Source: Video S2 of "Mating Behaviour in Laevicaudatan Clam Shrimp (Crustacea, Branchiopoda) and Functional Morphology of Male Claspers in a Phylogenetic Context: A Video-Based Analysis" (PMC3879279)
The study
The authors film live Lynceus brachyurus, a freshwater clam shrimp with separate sexes collected from temporary ponds in Denmark, to study mating behaviour and how the male claspers work. Claspers are the modified first pair of trunk limbs; each has a 'hand', a movable 'finger' and two palps. The body is enclosed in a rounded, two-valved carapace. Males have a truncate rostrum, females a pointed one.

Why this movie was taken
It records a male in contact with another animal, to show clasper use. The caption calls the partner a female, but the main text cites Video S2 for males clasping males, so the partner's sex is unsure. Animals were kept in small petri dishes or glass bowls and filmed through video equipment in 1994 or 2010 (which is not stated for this clip). Natural colour, no stain or marker; single view. Frames were captured at 25 per second; no clock or scale bar.

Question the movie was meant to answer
How does the male position and move his claspers and body relative to the other animal's carapace?

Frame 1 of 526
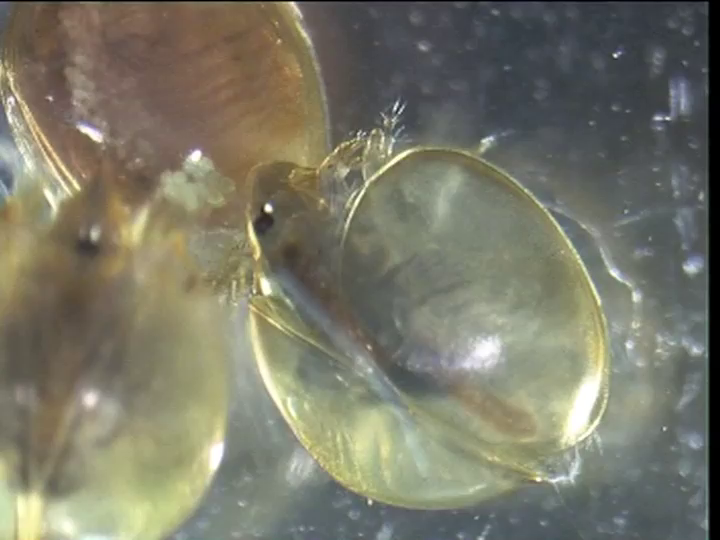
Three clam shrimp, Lynceus brachyurus, lie together here. Each has its trunk and limbs housed between two rounded carapace valves joined along the back, and a large head that can extend out in front. The second antennae are branched, setose swimming limbs, while trunk limbs inside the valves beat to move water for feeding and respiration. In males the first trunk limbs are claspers: from other work, the movable finger closes against the hand to pinch a partner's valve margin, with the palps probably helping to sense or position the grip. The movie asks how a male places these claspers and his body against another animal's carapace.

At the start, the animals are already touching or nearly so. The sharpest one is seen obliquely from above, with its valves on either side of the hinge, its gut showing through as a brownish strand, and its dark eye and bristly antennae exposed. Its blunt head front suggests a male. A second animal, out of focus, points its head at the valve edge of a larger brownish individual, a position compatible with clasping, but its rostrum looks tapered and no clasper grip is resolved. Who is holding whom, and the partner's sex, therefore remain open. The pale clump between them could be eggs or detritus.

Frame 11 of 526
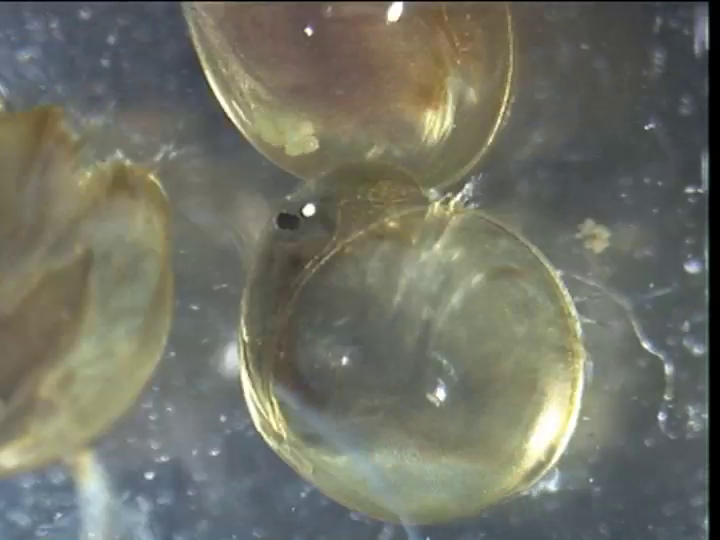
The sharp animal, probably a male, and the larger brownish animal now move as a coupled pair. In under half a second, he rolls from an oblique back view onto his side, bringing his head front and anterior ventral valve opening against the partner's valve margin. His gut now follows the back edge, and his antennal setae splay beside the contact. The partner swings across with him while the contact persists, which fits a clasper grip. The claspers would lie just behind the head there, but hand and finger are not resolved, so simple pushing by swimming limbs remains possible.

The out-of-focus animal sweeps past, turns and separates freely, so my earlier suggestion that it might be the clasper now looks unlikely; it may be a rival or just a passer-by. The pale clump travels with the partner, so it is attached to or inside that animal. Eggs are possible, but so are epibionts, so it does not settle the partner's sex.

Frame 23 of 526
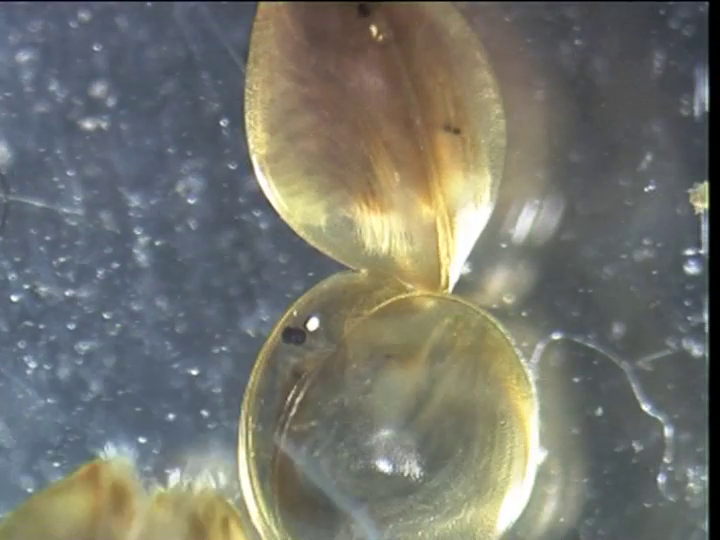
The pair stays coupled for another half second. The probable male remains side-on while the partner rolls about its long axis against him, from a broad side view to nearly edge-on. Most of the roll is over in the first quarter second. The pair drifts together throughout, his eye travelling about a third of a valve length in all, most of it during the roll. A contact that survives this roll and shared travel is better explained by a grip than by pushing, especially since his splayed antennal setae have disappeared from beside it, probably folded in.

The partner's paired valve margins now seem to run along its exposed face, with bright, setae-like trunk-limb structures beside them, so this is probably its ventral gape. These margins converge where his head meets his own valve edge, the place his claspers should emerge. He is therefore probably pinching a free valve margin near one end of the gape, although hand and finger remain hidden. The third animal moves away independently, so the coupling is specific to this pair. The partner's sex remains unresolved.

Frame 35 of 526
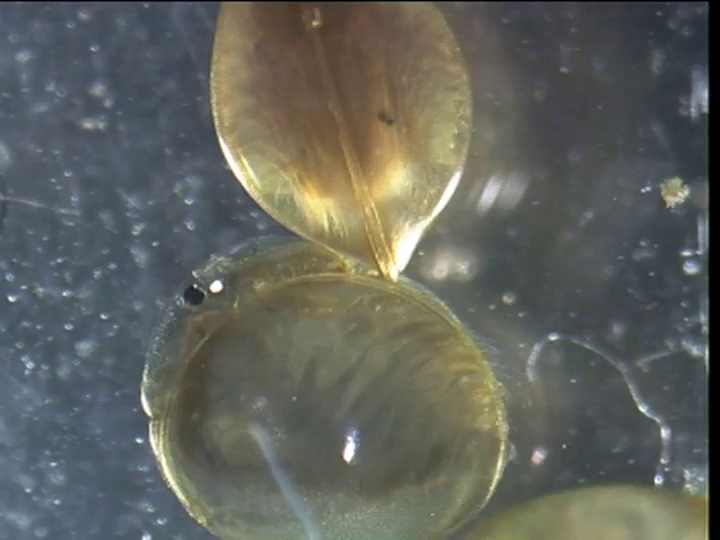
The probable male rolls into fuller profile without losing his hold, so the contact acts as a pivot rather than a rigid coupling. Most of his turn takes about a fifth of a second. The notch between head and dorsal valve edge then shows, and his trunk limbs appear through the translucent valve as a slanted row, so he was more oblique earlier than I described. Fine setae, probably from these limbs, later project past his valve margin beside the contact, marking that edge as his ventral gape.

This places the contact just behind his rostrum, at the front of the gape where claspers emerge, and strengthens the grip reading. Small bright beads there could be clasper parts, but hand and finger remain unresolved.

The partner also rolls slightly, bringing its paired margins toward its midline, still converging on the hold. Both then drift together while the third animal passes without dislodging them. The partner's sex remains unknown.

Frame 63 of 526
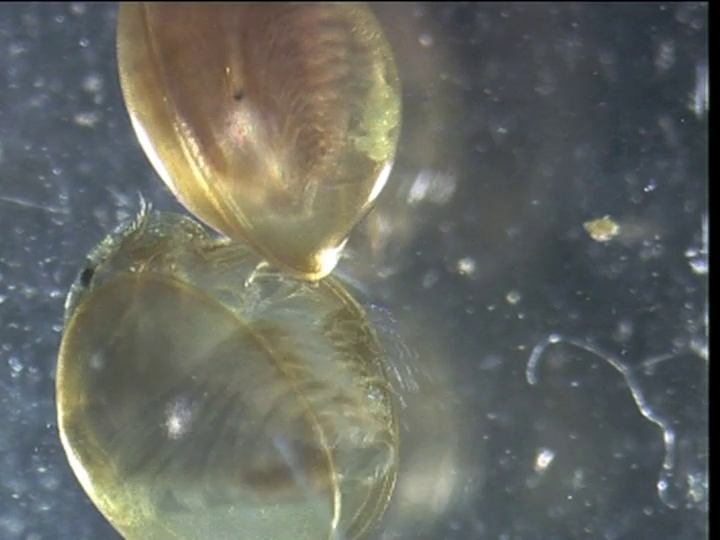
The probable male continues the same roll past profile, turning his underside into view while still coupled to the partner. The turn is gradual for about half a second, then quickens: his near valve margin sweeps across his body and exposes the gape, its trunk limbs and the setae projecting past the far margin. Most of the widening is probably rotation, though he may also be parting his valves. The partner's narrow end stays at the front of this gape, confirming that the hold lies where claspers emerge. A slender, hooked structure now appears there, probably a clasper finger or palp, but its closure on the margin is not resolved.

The partner also turns slowly, carrying its paired margins aside and revealing a curved, probable trunk-limb row through its valve. That row lies well away from the paired line, so my identification of the line as its gape is less secure. The pale clump now appears within the valve outline, which favours eggs somewhat, but the sex remains open.

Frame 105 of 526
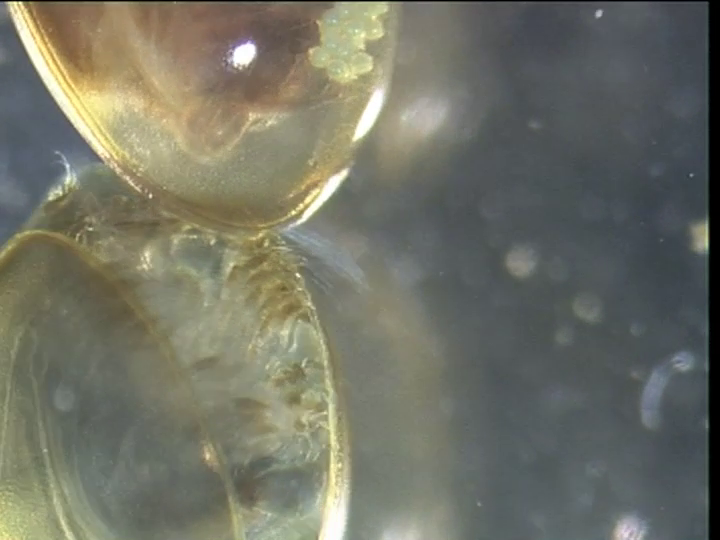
The coupled animals keep the hold while both turn around it, with most of the partner's roll coming in a burst of about a quarter second midway. Its paired margins swing to the edge of the body and what looked like its narrow end broadens into a rounded valve, so that taper was only an oblique view. A rounded brownish lobe of soft tissue shows through the valve, separated from its rim by clear space, so the male is probably holding only the thin free rim.

His gape opens slightly more than the camera zoom explains and his eye rolls from view, exposing more of his underside. Trunk limbs with comb-like setae shift within it, probably still beating. The hook has given way to a clear, rounded outline under the partner's rim, possibly a clasper hand, but finger closure is unresolved.

The pale clump resolves into rounded, egg-like bodies, favouring a female, though surface epibionts remain possible.

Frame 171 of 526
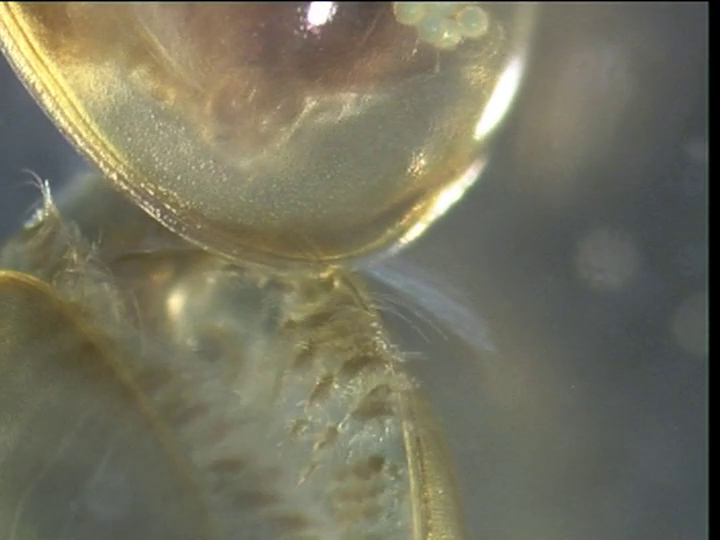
The male keeps his hold while his trunk limbs go on working behind it. The partner's rim meets the same point at the front of his gape for the whole 2.6 seconds, and neither animal rolls in a burst, so the pair has settled from repositioning into a steady grip. He turns only slowly: the outer face of his far valve comes into view beyond its rim, and dark-tipped limb parts line both sides of the gape, giving a nearly ventral view.

Setae repeatedly fan past that rim and draw back, strengthening the earlier suggestion of beating limbs. This probably maintains feeding and respiratory flow, leaving only the first pair committed to clasping.

A bright, rounded knob now sits where I suggested a clasper hand, and fine lines show through the partner's rim at the contact, perhaps a finger or palp reaching inside. Closure is still unresolved.

The clump's uniform, separate spheres travel with the partner's body, which further favours eggs and a female, without proving it.

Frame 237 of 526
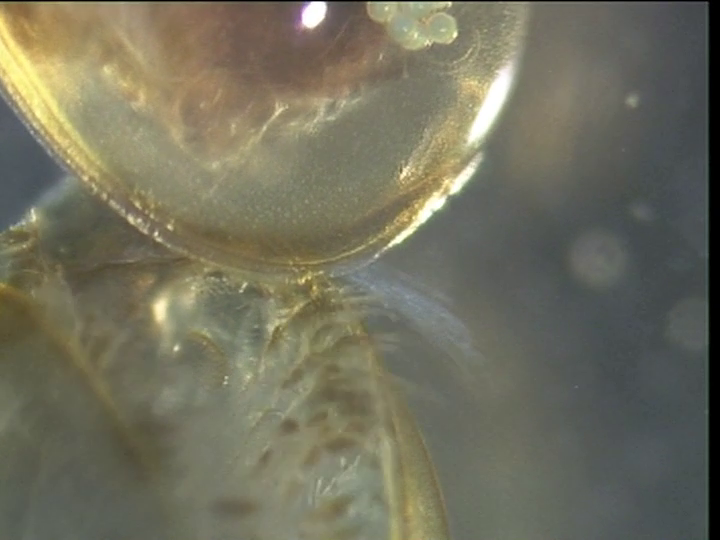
The male holds the partner steadily for another 2.6 seconds while the limbs behind his claspers beat in a slow, regular rhythm. Bands of dark-tipped limb parts pass along the gape from rear to front about every 0.6 seconds, or 1.7 per second, and setae extend and withdraw at both of its sides, including a tuft by the near valve that drops, rises and drops again. This travelling wave supports ongoing, metachronal feeding and respiratory beating.

The bright knob, by contrast, keeps its place beneath the partner's rim and does not join the cycle. That stillness fits a first-limb clasper clamped in place, but the knob also moves exactly as his head does, so a fixed part of the head is possible. A curved, amber-edged structure now shows beside it, perhaps part of the hand or finger, although a neighbouring limb could also lie there, and closure remains unresolved.

The partner is not struggling visibly. Its egg-like spheres shift slowly inward from the body outline, more than the hold itself moves, so the partner probably rolls slightly while the grip stays at the same part of the rim.

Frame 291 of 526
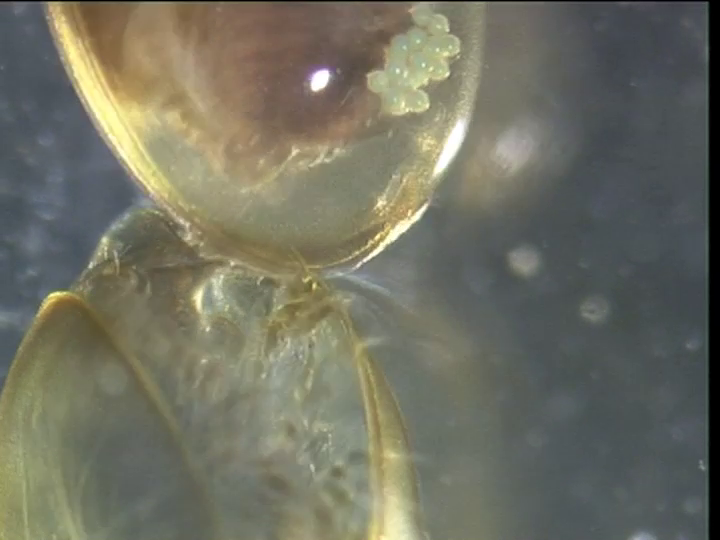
The male keeps the grip steady for another 2.2 seconds while his trunk limbs begin to beat faster. Dark-tipped waves pass forward along the gape about 0.55 seconds apart at first and 0.5 or less later, a rise from about 1.8 to 2.1 per second, and they sweep more of its length. The rounded knob stays under the rim meanwhile, again separating still from beating parts. The quickening may be a change in feeding or respiratory drive, or a first step toward swimming.

As the camera zooms out, the front of his near valve comes into view, and between it and the partner's rim sits a smooth, translucent lobe, probably his head. It passes behind the rim, so he seems to brace or tuck his head against the partner's valve, with the claspers meeting the free edge just behind. A small bristled appendage beside this lobe lifts, lowers and lifts again, then lies across it. It may be part of a folded second antenna, moving without loosening the hold.

Fine lines cross the rim at the contact, but whether they are palp, finger or setae is unclear. The partner's egg-like spheres keep nearly the same place relative to the hold, so its slow roll has almost stopped.

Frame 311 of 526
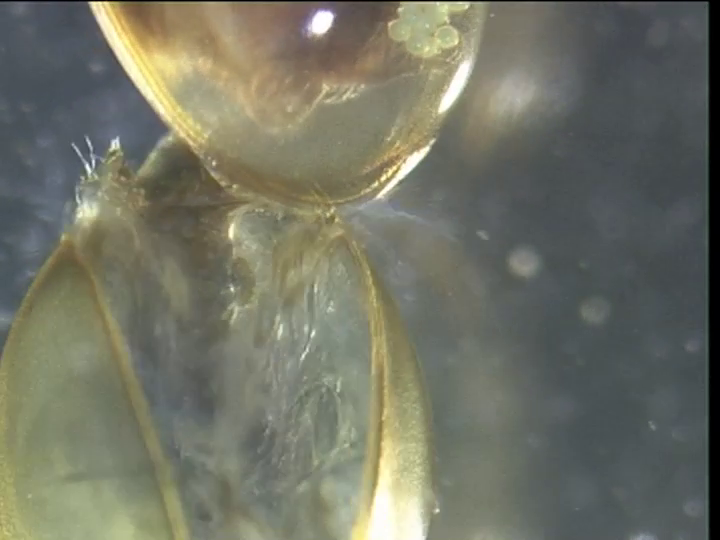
The male's claspers act as a hinge that holds while the animals rock about it. Midway through this 0.8-second interval the partner's valve swings away from his probable head, opening a gap and exposing the lobe's tip, then swings back within about an eighth of a second. The rim stays attached at the front of his gape, so the head may steady the pair, but the grip apparently carries the hold. The knob stays beneath the rim throughout.

His limb beat keeps quickening: a dark band crosses the gape from rear to front and a setal tuft flicks out past his near valve, each twice, about 0.4 seconds apart. That is about 2.5 beats per second, and the stronger strokes may themselves help rock the pair.

A stout, bristle-tipped appendage then rises between near valve and head, probably the second antenna unfolding. Both animals shift together as it does, and he turns slightly more belly-on, which fits a swimming stroke that carries the partner along, though a single raised posture cannot prove it.

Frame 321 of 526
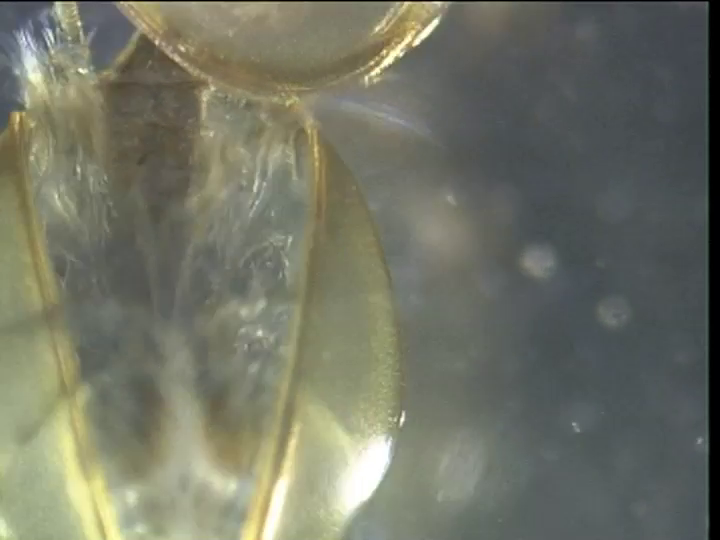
The male swings belly-up around his hold and the pair glides forward, his head leading. Both valve edges now flank a central midline, with the partner's rim still at the front corner of one side of the gape. A slender, ringed, setose branch reaches past his head, folds back, then extends again, confirming the second antenna. The pair lurches forward after the fold while background particles stay put, so a swimming stroke probably helps carry them.

His trunk limbs now show a paired, metachronal beat: brown-tipped limb parts appear at the rear of the gape, then midway, then at the front, before a symmetrical pair shows at the rear again. One cycle takes about 0.28 seconds, or roughly 3.5 per second, faster than the 2.5 just before and about twice the rate of the steady hold. Limb beating therefore rises as antennal swimming begins, without release of the partner.

The lobe beside the rim is indeed his head, continuing back as a brown median plate, probably the labrum. The knob's bright edge lies along this plate, weakening its identification as a clasper. The rostrum looks pointed from below, perhaps through foreshortening, so his sex rests mainly on the hold.

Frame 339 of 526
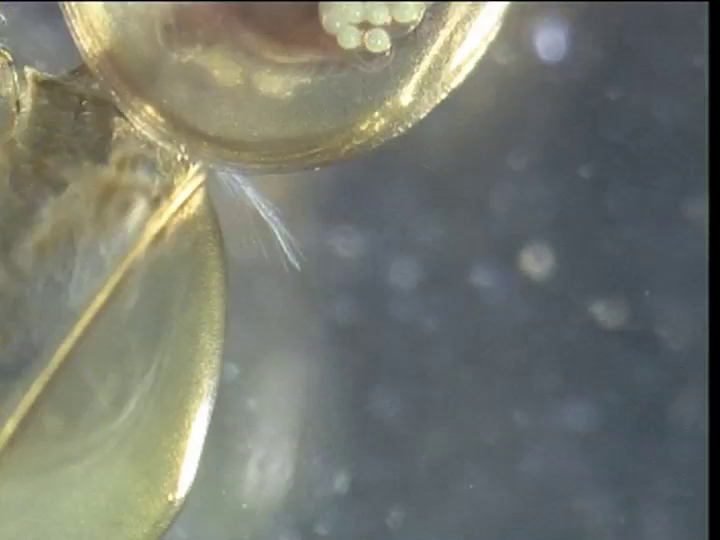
The male's grip now works as a firm link, so he and his partner turn together instead of rocking about the hold. The pair glides forward for about a quarter second, slips sideways, then turns by about 25 to 30 degrees and moves back, while suspended particles stay put. The contact swings around the partner's outline by about the same angle, as expected if both turn as one body. Uneven antennal strokes, drag from the partner or the partner's own swimming could drive this.

A setal tuft beside his valve's front corner swings backward early and stays extended. His trunk limbs keep cycling at about 3.5 beats per second, so the tuft does not follow their rhythm; it is more likely antennal, though a clasper palp or the partner's limb is possible.

The partner's spheres reappear inside the valve against the brownish body, a plausible brooding position that strengthens the case for a female. The clasper hand and finger remain unresolved.

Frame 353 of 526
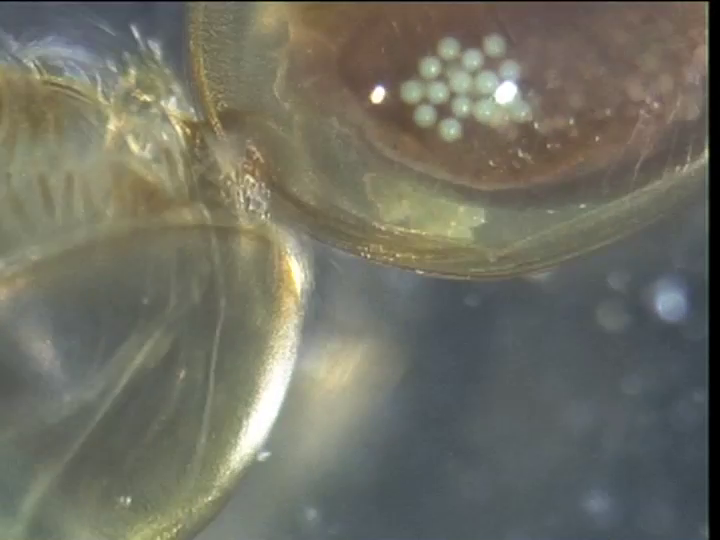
The male rolls about his hold while the partner turns broadside, so the grip works as a hinge again after briefly acting as a firm link. His near valve goes from a thin, edge-on rim to a broad, rounded face, mostly in the first quarter second. The pair then shifts together toward the partner's side, and one nearby suspended particle is swept ahead of the partner while others stay put. His front corner stays by the partner's rim throughout.

A textured, brownish structure now sits exactly where his gape meets that rim. It is probably clasper tissue, but hand, finger and closure remain unresolved.

His trunk limbs keep beating: long setae seen through the clear valve reappear in a similar diagonal sweep about 0.28 seconds apart, which corresponds to about 3.5 beats per second. The tuft by his front corner retracts, re-extends and is then hidden, so it is mobile.

About fifteen uniform spheres now lie under the partner's valve against the body. In another clip of this species, females carry the same kind of cluster in a similar place, so brooded eggs, and thus a female, are the likeliest reading.

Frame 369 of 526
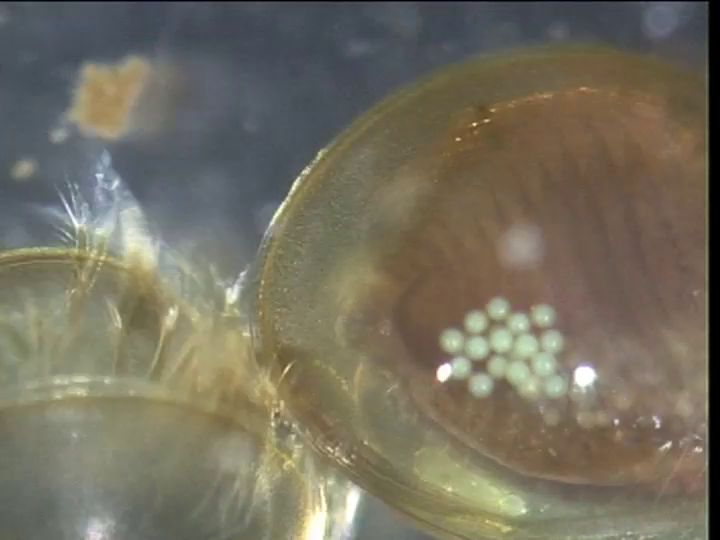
The grip works mainly as a firm link again, carrying the male and partner together through a small turn with little roll. Judged against suspended particles, because the view is also shifting, the pair drifts one way for about a third of a second, then moves toward the partner's side. His valve margin and the partner's egg cluster both turn by roughly 10 degrees, while the contact stays on the same stretch of rim and his gape looks about equally wide. Which animal's strokes drive this is unclear.

At the hold, a fine, curved structure becomes visible across the partner's rim late in the interval. A palp, finger tip or coarse seta could produce this, and closure remains unresolved. A pale projection also emerges beyond his front valve edge, possibly part of his head or an antenna.

His setae repeatedly rise and retract past the far valve, so limb beating probably continues. The egg-like spheres keep their arrangement through the movement, as expected of a cohesive brood.

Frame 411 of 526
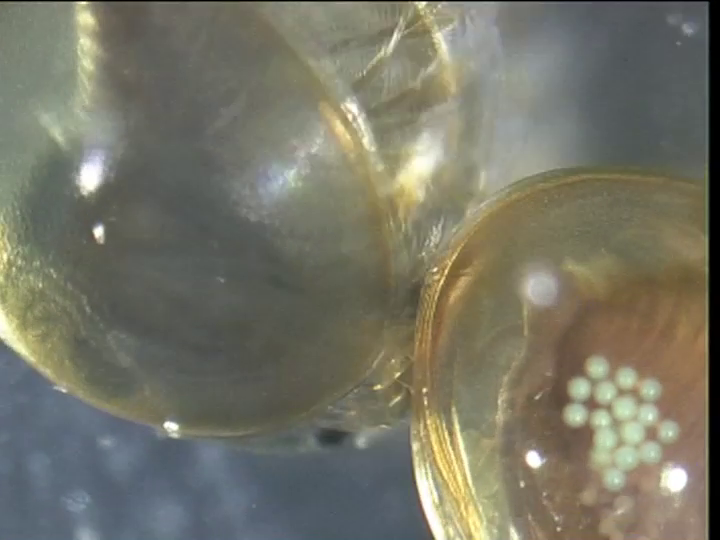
The male rolls from a near-belly view onto his side without letting go, so the hold again allows him to pivot. His near valve sweeps across most of the gape in the first 0.8 seconds, leaving a fringe of limb setae past its edge; later the far rim and limbs show again, so he has probably rolled back slightly. Both animals also turn the same way by several tens of degrees, as coupled bodies would.

His dark eye now emerges at the front, identifying the earlier pale projection as probably head with antennal parts. The contact lies between this head and the limb-filled gape, just where first-limb claspers should reach out. Fine lines cross the partner's rim through much of the turn, favouring a palp or finger tip hooked over it. Small hooked structures then appear beside the head, perhaps clasper tips or antennal setae; closure remains unresolved.

The partner's brood turns with her, its spheres still clustered.

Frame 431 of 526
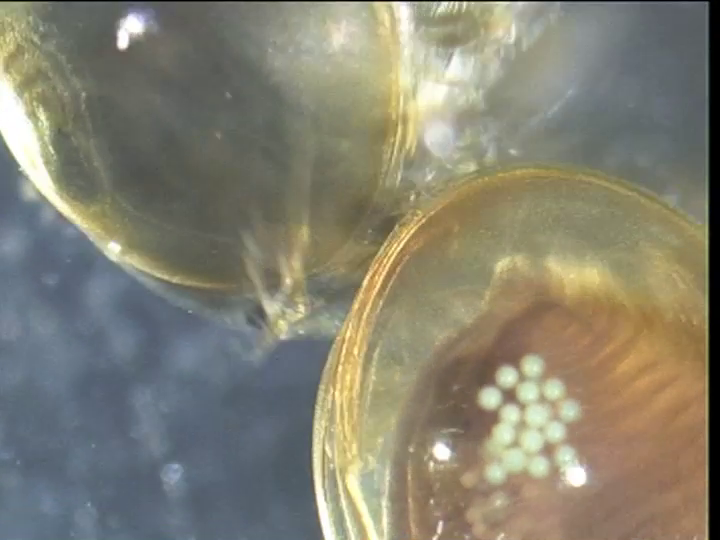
The male's second antenna strokes rapidly while his grip keeps the pair turning together as one body. A setose branch reaches out beside the partner's rim, swings back beside his head, splaying its setae near his valve, and folds before reaching out again. It does this six times in 0.8 seconds, or about 7 strokes per second, sampled at only three to four frames per stroke. His limbs in the gape flash and shift about every 0.28 seconds, so he makes about two antennal strokes per trunk-limb beat. The small hooked structures I considered possible clasper tips lay in this branch's path, so they are more likely antennal setae.

Meanwhile his head-to-valve axis, the partner's brood and the contact all turn by about 20 to 30 degrees in the same direction, fairly steadily. The contact thus stays on the same stretch of her rim, as a clamped margin should. His strokes probably drive the turn, but her limbs could contribute.

The turn brings more of her ridged, probable trunk-limb region into view. The clasper finger remains unresolved.

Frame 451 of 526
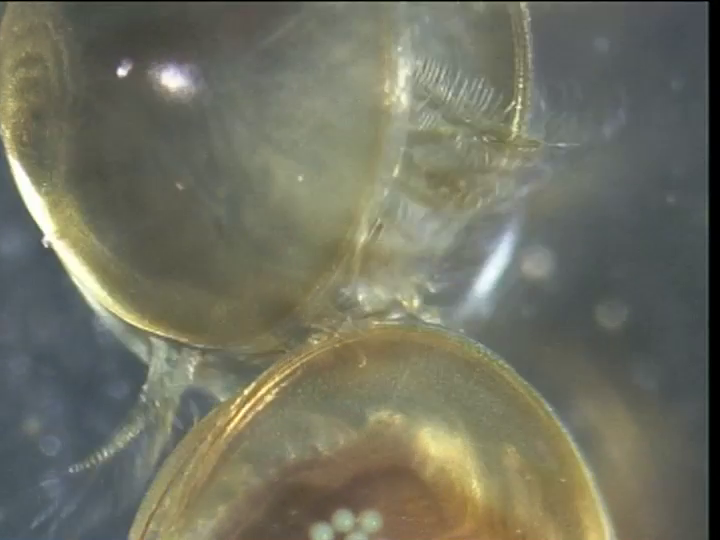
The male keeps hold while he rolls enough to bring his far valve and limb-filled gape back into view, mostly within the first half second. The partner's brood also turns, by about 13 degrees in the first third of a second, and the contact swings the same way, so the link combines shared turning with some pivoting.

A small, pale hook is now clearest just inside the partner's rim, seen through her valve. It keeps its place while limb parts beside it change: comb-like setae appear in the gape and glassy beads at the contact, then both return about 0.28 seconds later, with a brown tip over the rim in between. The beads and tip therefore probably belong to beating limbs, whereas the still hook is the best candidate yet for a clasper finger tip or palp. A mark on her valve remains possible, and closure is not seen.

His second antenna keeps its fast rhythm, reaching out and swinging back roughly every 0.14 seconds, still about 7 strokes per second. Its ringed branch reaches further past the head than before, so the strokes may be growing larger, or the roll may simply show them better.

